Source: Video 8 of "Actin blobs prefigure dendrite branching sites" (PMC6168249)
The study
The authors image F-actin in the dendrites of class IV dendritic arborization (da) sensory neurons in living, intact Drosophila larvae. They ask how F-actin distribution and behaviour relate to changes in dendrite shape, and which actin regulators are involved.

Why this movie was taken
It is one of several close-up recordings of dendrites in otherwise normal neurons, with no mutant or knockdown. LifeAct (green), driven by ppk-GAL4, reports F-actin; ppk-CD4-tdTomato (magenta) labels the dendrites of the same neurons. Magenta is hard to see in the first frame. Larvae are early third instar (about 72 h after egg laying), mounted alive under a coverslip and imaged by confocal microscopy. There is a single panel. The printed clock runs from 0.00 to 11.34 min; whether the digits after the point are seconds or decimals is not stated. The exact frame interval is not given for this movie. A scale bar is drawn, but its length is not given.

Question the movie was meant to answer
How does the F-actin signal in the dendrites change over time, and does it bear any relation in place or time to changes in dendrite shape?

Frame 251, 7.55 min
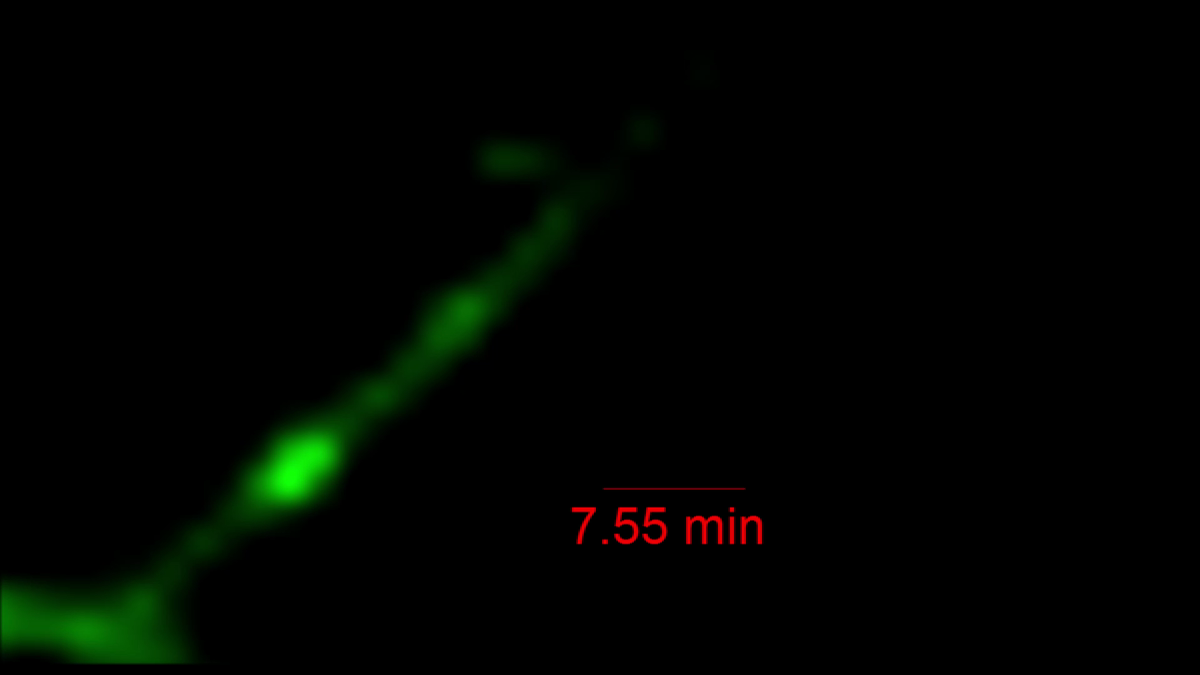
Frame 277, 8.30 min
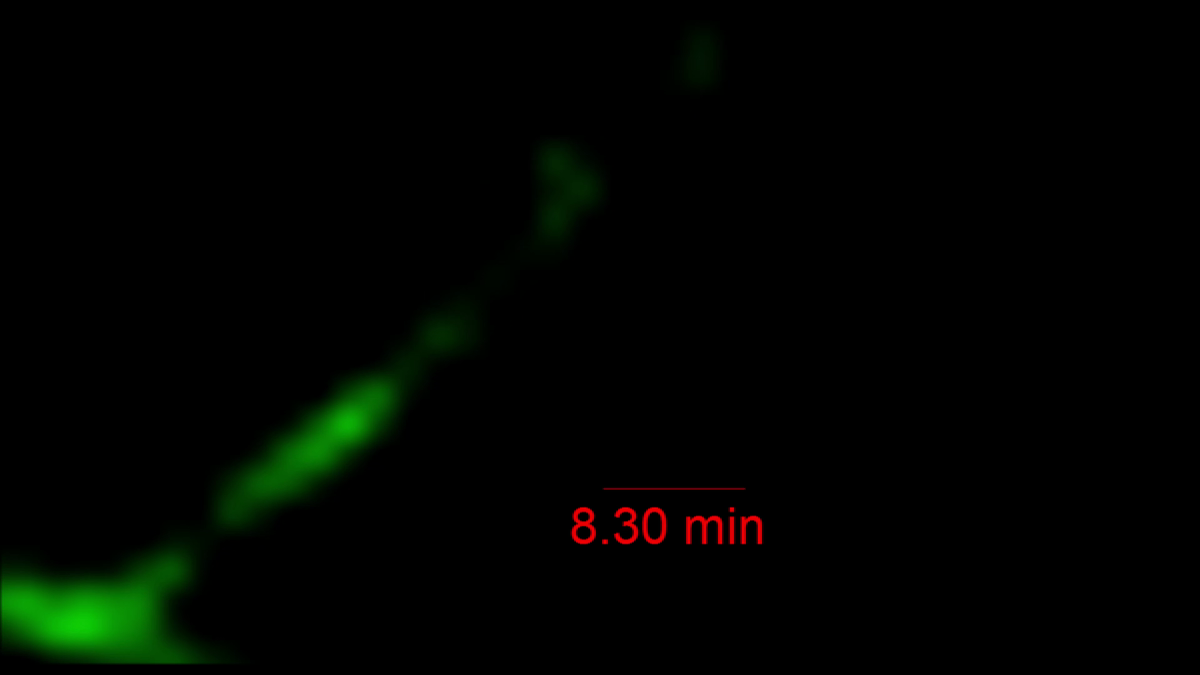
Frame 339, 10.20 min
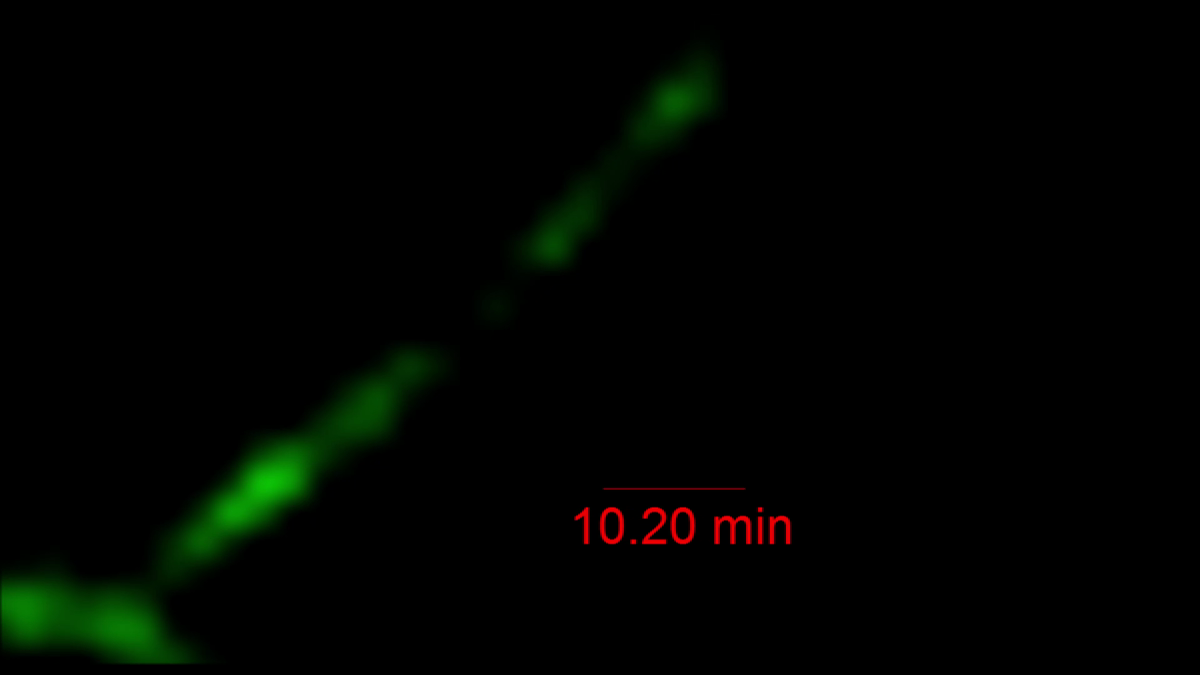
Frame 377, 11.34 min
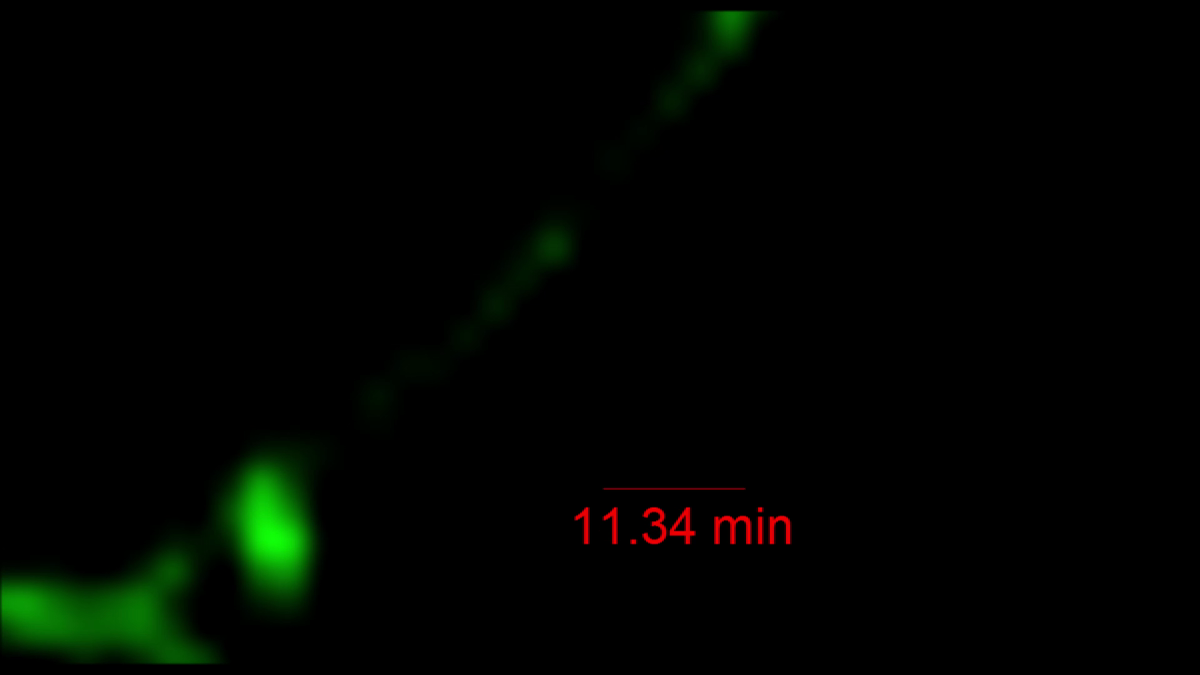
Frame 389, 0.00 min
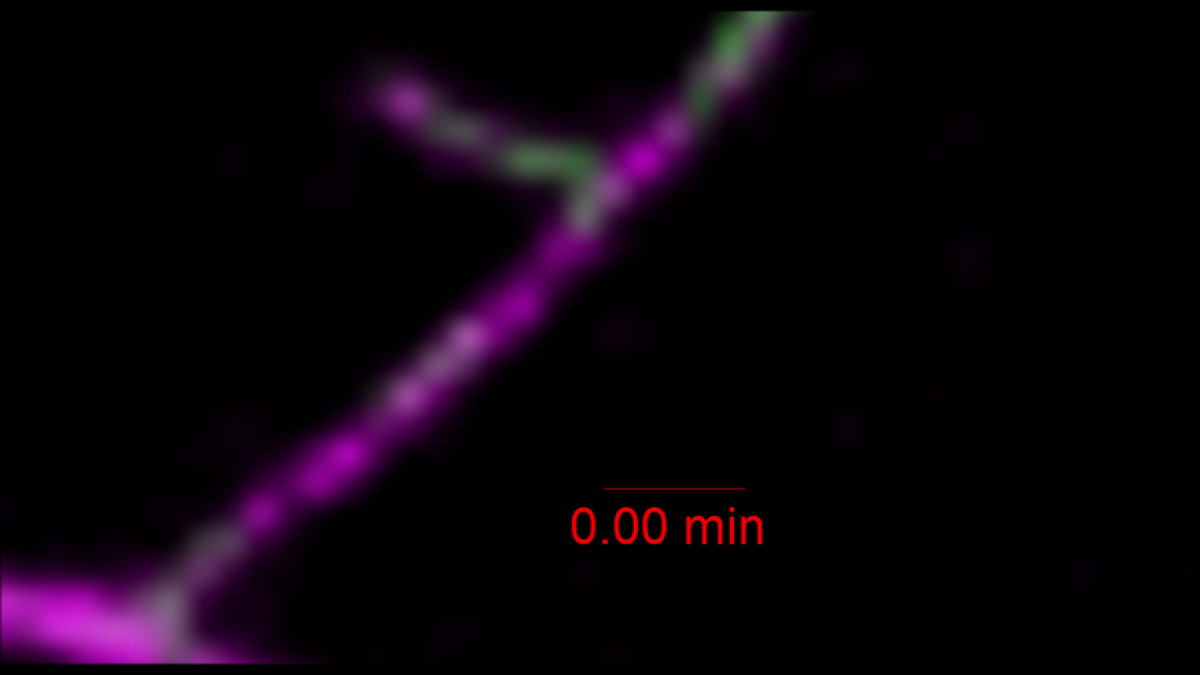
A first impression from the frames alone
A pre-formed F-actin pool stalls in an unbranched shaft, then leaves it almost whole as a new side branch on the flank opposite the old branch. Seen: an F-actin core sits in the shaft from about 8.68 min with no membrane protrusion. It is compact at 10.58 min, rounds to one side at 10.96 min and is a stout projection at 11.34 min, with weak CD4-tdTomato at its edge. The adjoining shaft loses most of its LifeAct as this happens, and the projection is wider than the shaft. Known: branched or Spire-nucleated actin can push membrane, and F-actin enrichment before branching is reported in these neurons. Inference: the unusual part is the near-complete exit. The branch may start by a cohesive actin body being displaced or expelled sideways, with added assembly, rather than by a thin filopodium growing from a patch that stays in the shaft. The site was bare shaft at 0.00 min, so this is not an old branch refilling.

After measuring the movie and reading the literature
Actin cluster becomes a branch, but stays rooted
In one fly nerve cell, a paused cluster of actin in a dendrite bulges out to start a new side branch, but much of the actin signal stays in the dendrite at the branch base rather than leaving with it, and the authors already published this event.

Class IV da neurons often hold a cluster of F-actin at a spot in the dendrite shaft before a branch grows there. The first reader proposed that one such cluster leaves the shaft almost whole, as a body pushed out sideways. The direct test, marking old filaments by photoconversion, cannot be run on this movie, so mechanism is untested. What can be tested is where the signal lies.

The visible event is real, but it is one event in two 23 s intervals. LifeAct is confined to the shaft until 10.58 min, bulges at 10.96 and projects at 11.34, opposite the old branch. The membrane label follows and lies past the LifeAct tip.

The exit is not what the pixels show. On-axis LifeAct at the site was 806, 860 and 792 over the last three images, while side signal rose 6, 154, 594. Nine choices of axis and cut-off gave on-axis changes of -29% to +10%. The body straddles the shaft. The distal shaft did lose its LifeAct, but mostly before the projection. Nor was the pool steady: it arrived at 7.55 min, moved, faded by 9.44 and recovered.

The source of the side signal is open. Site plus neighbouring shaft rose 28% in the last two intervals, but the whole shaft strip did not exceed its 10.19 min level, and relative to the thick branch the site and neighbours were higher at 9.81 than at the end. New assembly and movement along the shaft both remain possible.

In other movies, near-complete exit was seen in 0 of 2 measurable cases. Video 9 keeps its shaft signal while side signal grows. Video 6 keeps a bright base, although base and side signal both fall later. Video 7 could not be measured because its shaft curves, and its on-axis value fell.

The paper already shows this event. Fig. 2C is the same recording: blobs merge at 452 s and a dendrite emerges by 657 s; its 838 s panel, later than the movie, has LifeAct at the base and along the branch. Fig. 4C shows a similar control branch. The text reports prelocalisation in 83% of 53 new branches, then F-actin infusion. Hatton et al. found LifeAct doubling before outgrowth and extending into the branchlet, dependent on Spire.

My reading: a rooted blob from which a branch grows (about 0.78). Partial bodily displacement is not excluded (about 0.07). This is an ordinary, published event, with the 'exit' part unsupported.

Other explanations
1. Cohesive body expelled almost whole (reader's view), about 0.07. For: distal shaft LifeAct nearly gone at 11.34 and the body tilts across the shaft; on-axis falls up to 29% in the least favourable variant. Against: on-axis kept or mildly reduced in 9 of 9 variants, distal loss mostly earlier, F-actin at the base at 838 s. The decisive test, photoconversion, cannot be run.
2. Redistribution of shaft actin into the site as the main source of the branch signal, about 0.35, and new assembly as the main source, about 0.4. These are two versions of the rooted-blob reading and share its probability. For redistribution: peak shifts proximally about 0.6 um from 9.8 to 11.3 min as distal signal falls, and normalised site plus neighbours is lower at 11.34 than at 9.81. For assembly: site plus neighbours up 28% raw and 18% normalised in the last two intervals.
3. Kink, tilt or focus change, about 0.03. For: thick-branch LifeAct varies about twofold between images. Against: CD4 straight on both sides with a spur; elongated branch at 838 s.
4. Display, compression or bleed, less than 0.02. Green-only half has R and B of about 15 and 7 where G>200, and CD4 extends past LifeAct.
The remainder is undecided.

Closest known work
PMC6168249 (source, opened): same cell and same event; stalling, merging, branching and F-actin infusion are reported. It does not claim complete exit and I found no shaft-versus-branch balance.
PMC12516318 (Hatton et al. 2025, opened at passages), nearest independent paper: same neuron class at L2. About half of new branches arise from de novo puncta and half from motile blobs; LifeAct rises about twofold in the 60 s before outgrowth and extends into the branchlet, and needs Spire. Same: pre-formed blob at the site extends into the branch. Differs: larval stage, and the rise there comes before outgrowth.
PMC8534399 (review, opened at passages): actin patches, and citing Stürner et al. 2019, Arp3::GFP at the site about 60 s before branching, decreasing at the base afterwards. That paper was not found in the collection.
PMC6168268 (commentary): tried, not open.
Left as new: only the on-axis/off-axis measurement of this one event, which argues against near-complete exit.

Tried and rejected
- Near-complete exit as a measured fact: rejected, on-axis signal changes by -29% to +10% in 9 variants.
- Net assembly as a measured fact: dropped from my first version; the rise depends on the starting image and on normalisation.
- Second half of the file as independent evidence: rejected, it is the same 31 images.
- Kink or focus alone: rejected on the CD4 spur and later panel.
- V6 dim image at clock 5.90 (site total 390 between 1713 and 1034): not used.
- V7 straight-axis measurement: invalid on a curved shaft.

